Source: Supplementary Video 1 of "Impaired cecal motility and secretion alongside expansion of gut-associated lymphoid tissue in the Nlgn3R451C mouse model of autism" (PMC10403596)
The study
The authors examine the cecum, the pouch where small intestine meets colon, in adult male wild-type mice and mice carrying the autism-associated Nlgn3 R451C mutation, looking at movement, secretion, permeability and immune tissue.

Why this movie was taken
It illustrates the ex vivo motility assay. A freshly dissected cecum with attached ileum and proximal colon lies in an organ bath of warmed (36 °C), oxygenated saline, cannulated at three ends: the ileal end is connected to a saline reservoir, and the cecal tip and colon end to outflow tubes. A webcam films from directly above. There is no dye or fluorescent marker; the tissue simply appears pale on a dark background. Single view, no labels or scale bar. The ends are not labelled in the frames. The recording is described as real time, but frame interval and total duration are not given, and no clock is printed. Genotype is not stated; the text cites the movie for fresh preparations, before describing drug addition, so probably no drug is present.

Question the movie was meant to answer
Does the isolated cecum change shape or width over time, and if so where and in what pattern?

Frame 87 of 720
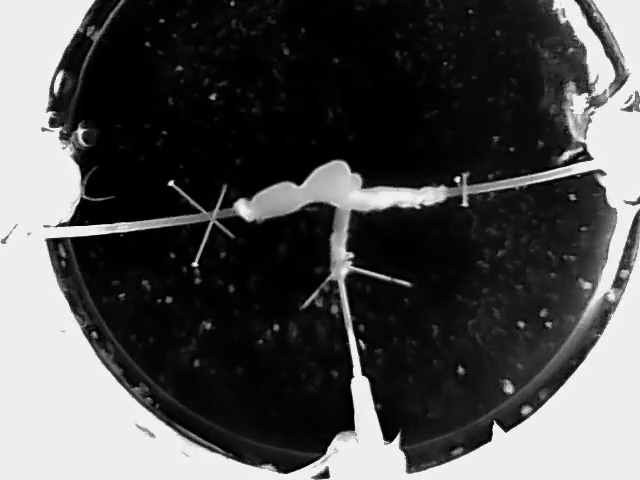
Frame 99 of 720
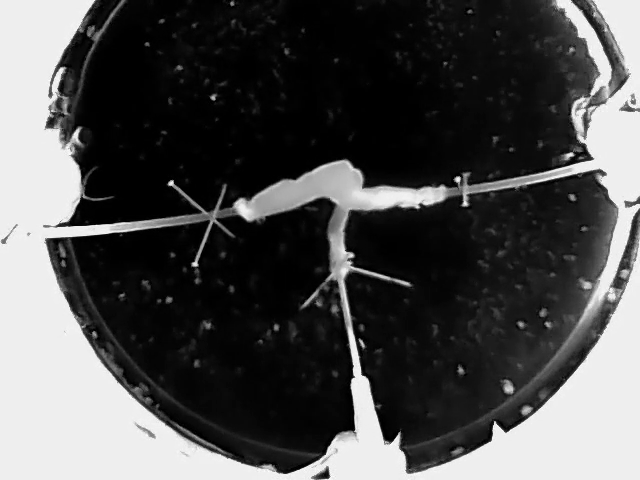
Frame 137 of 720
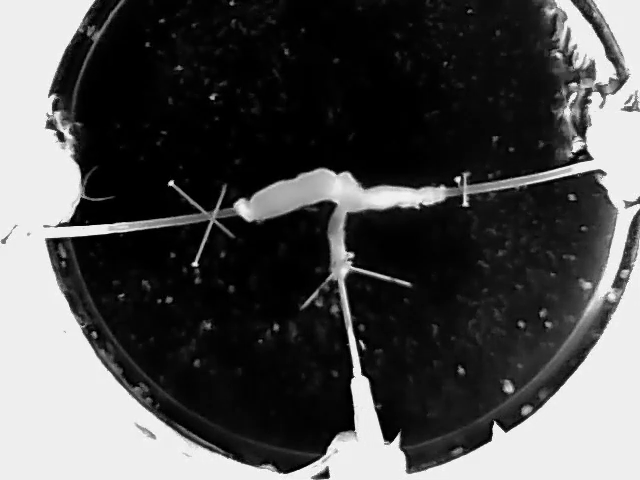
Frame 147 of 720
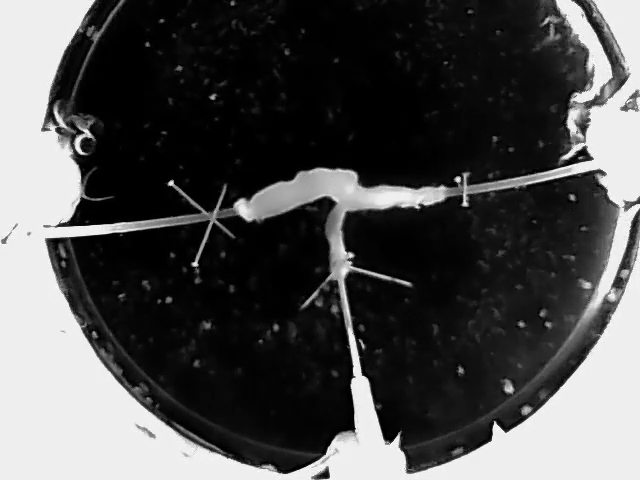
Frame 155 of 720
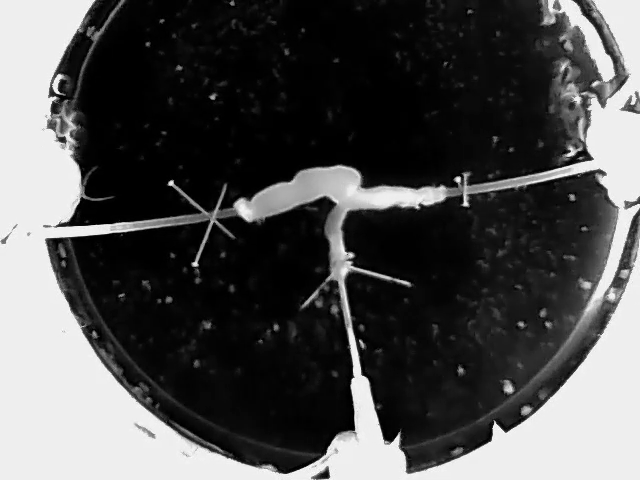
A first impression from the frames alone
Mid-body contraction changes from slow build and quick release to quick build and slow release. Seen: the first waist grows from about frame 21 to 87 and mostly opens between about 89 and 99. The last goes from a nearly smooth outline at about 462 to a distinct notch by 475, peaks near 489-497, and its residual step fades only by about 551-571. The waist of frame 367 also releases slowly. Established: gut relaxation depends on loss of excitation, inhibitory nerve release of nitric oxide and purines, and distending pressure. Inference: inhibitory drive may weaken, or excitation may recruit muscle all at once rather than in sequence. Lower filling pressure is a serious alternative for the slow opening, but does not by itself explain the faster onset.

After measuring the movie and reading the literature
Cecum's first squeeze travels, last one stays put
In one burst of movement by an isolated mouse cecum, the first squeeze crawls along the pouch and so builds slowly at any one spot, while the last one closes a whole stretch almost together and lets go more slowly, for a reason this movie cannot settle.

The cause of the slow release cannot be tested here: the movie has no pressure trace, no drug and only one complex. What follows is one first event and one last event.

The movie shows a cecal motor complex: a wave from the tip, ripples while the base narrows, a final mid-body squeeze, then slow widening. The reader's contrast between first and last squeeze is real at mid-body. Closing takes 64 against 20 frames at one band and 38 against 24 at the next; half-reopening takes 12-14 against 28-32, far above noise.

The slow build has an ordinary explanation. The first squeeze travels: half-closing moves from the tip side at frame 9 to mid-body at about 65. The last closes the same stretch within 12 frames. So 'in sequence' against 'all at once' is right as description; nerve recruitment is inference. Onset does not change progressively in any of five analyses, and by notch depth the last event is tied slowest of eight. One count goes against full equality: scaled to amplitude, the last closes faster in 6 of 9 columns, as expected if the first is smeared by travel, though no moving-frame fit proves this.

The slow release survived a check I expected it to fail. With the local chord subtracted it is still longer in the last event, 64 against 16 frames, or 34 against 16 in a capped window. Base refilling cannot explain the early part, because the base narrowed by 1.1 px in the first 60 frames, and base change did not predict release time. Refilling or falling tone remains the leading account of the later tail, when waist and base widen together. One notch measure suggests that release lengthens through the complex (N=8, p=0.037, uncorrected), but narrower anchors and both fixed columns do not reach significance. Weakened inhibition is therefore neither supported nor excluded.

The source paper states that complexes begin with a forward contraction and gives slower, longer forward than reverse contractions. Fig. 2B plots that slow diagonal. Slow base widening is clear in Fig. 1C but not Fig. 2A. It does not time waist release or describe the last contraction.

A small lead remains: the last squeeze is stationary, pushes the base from 36.0 to 40.7 px, and looks like events in tetrodotoxin in Fig. 1D, by eye only. Several complexes with recorded pressure would settle whether it is a distinct event. Low interest.

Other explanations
1. Weaker inhibitory drive or slower relaxation at the waist: about 25%, raised after the checks. For: release remains slower after local base correction, and one notch measure shows lengthening over events. Against: the trend is not significant in 3 other measures; no drug, no pressure. Untested.
2. Low filling: about 20% for the release. For: base is not widening in the first 60 frames of release. Against: area had recovered from 2000 to 2453 px2 (f375-455) and the base was 40.7 px at f487, well above its mid-complex width.
3. Last event is a different, perhaps muscle-driven contraction: about 20%, may overlap 1 or 2. For: stationary, and base widens 36.0 to 40.7 px as the waist closes; Fig. 1D shows mid-cecal events in TTX with brief base widening (by eye, one heatmap). Untested.
4. Artefact: under 3%; visible directly in frames and far above noise. Notch measures do depend on anchors for the trend.

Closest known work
Nearest opened: PMC10403596 (source). Same preparation and the forward-then-ripple complex; what is left as new is only the timing of closing against release and the stationary last event, from one complex. PMC3622892 (opened at passages): rabbit colon, pressure plus diameter separates active from passive relaxation; this movie lacks pressure. PMC7040375 (opened at passages): mouse colon complexes vary with distension; not cecum. PMC7817771 (opened at passages): mouse small intestine, muscle contractions clustered by nerves with NO required; not first-v-last timing. PMC5401895 (opened at passages): rabbit colon, neurogenic mass peristalsis and TTX-resistant ripples. PMC3796268, PMC8511480: abstracts only, not opened.

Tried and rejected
Progressive faster onset: no trend, 5 of 5 analyses. My first reading that both releases start equally fast: withdrawn, since amplitude-scaled speeds are 0.038 v 0.065. My claim that base refilling explains the whole slow release: narrowed to the late tail, since the base did not widen in the first 60 frames. My claim of comparable closing speeds: narrowed, 6 of 9 columns favour the last. Trough-linking for middle ripples was unreliable. Two-exponential base and late-waist fits were degenerate and are not used. No conversion to seconds.

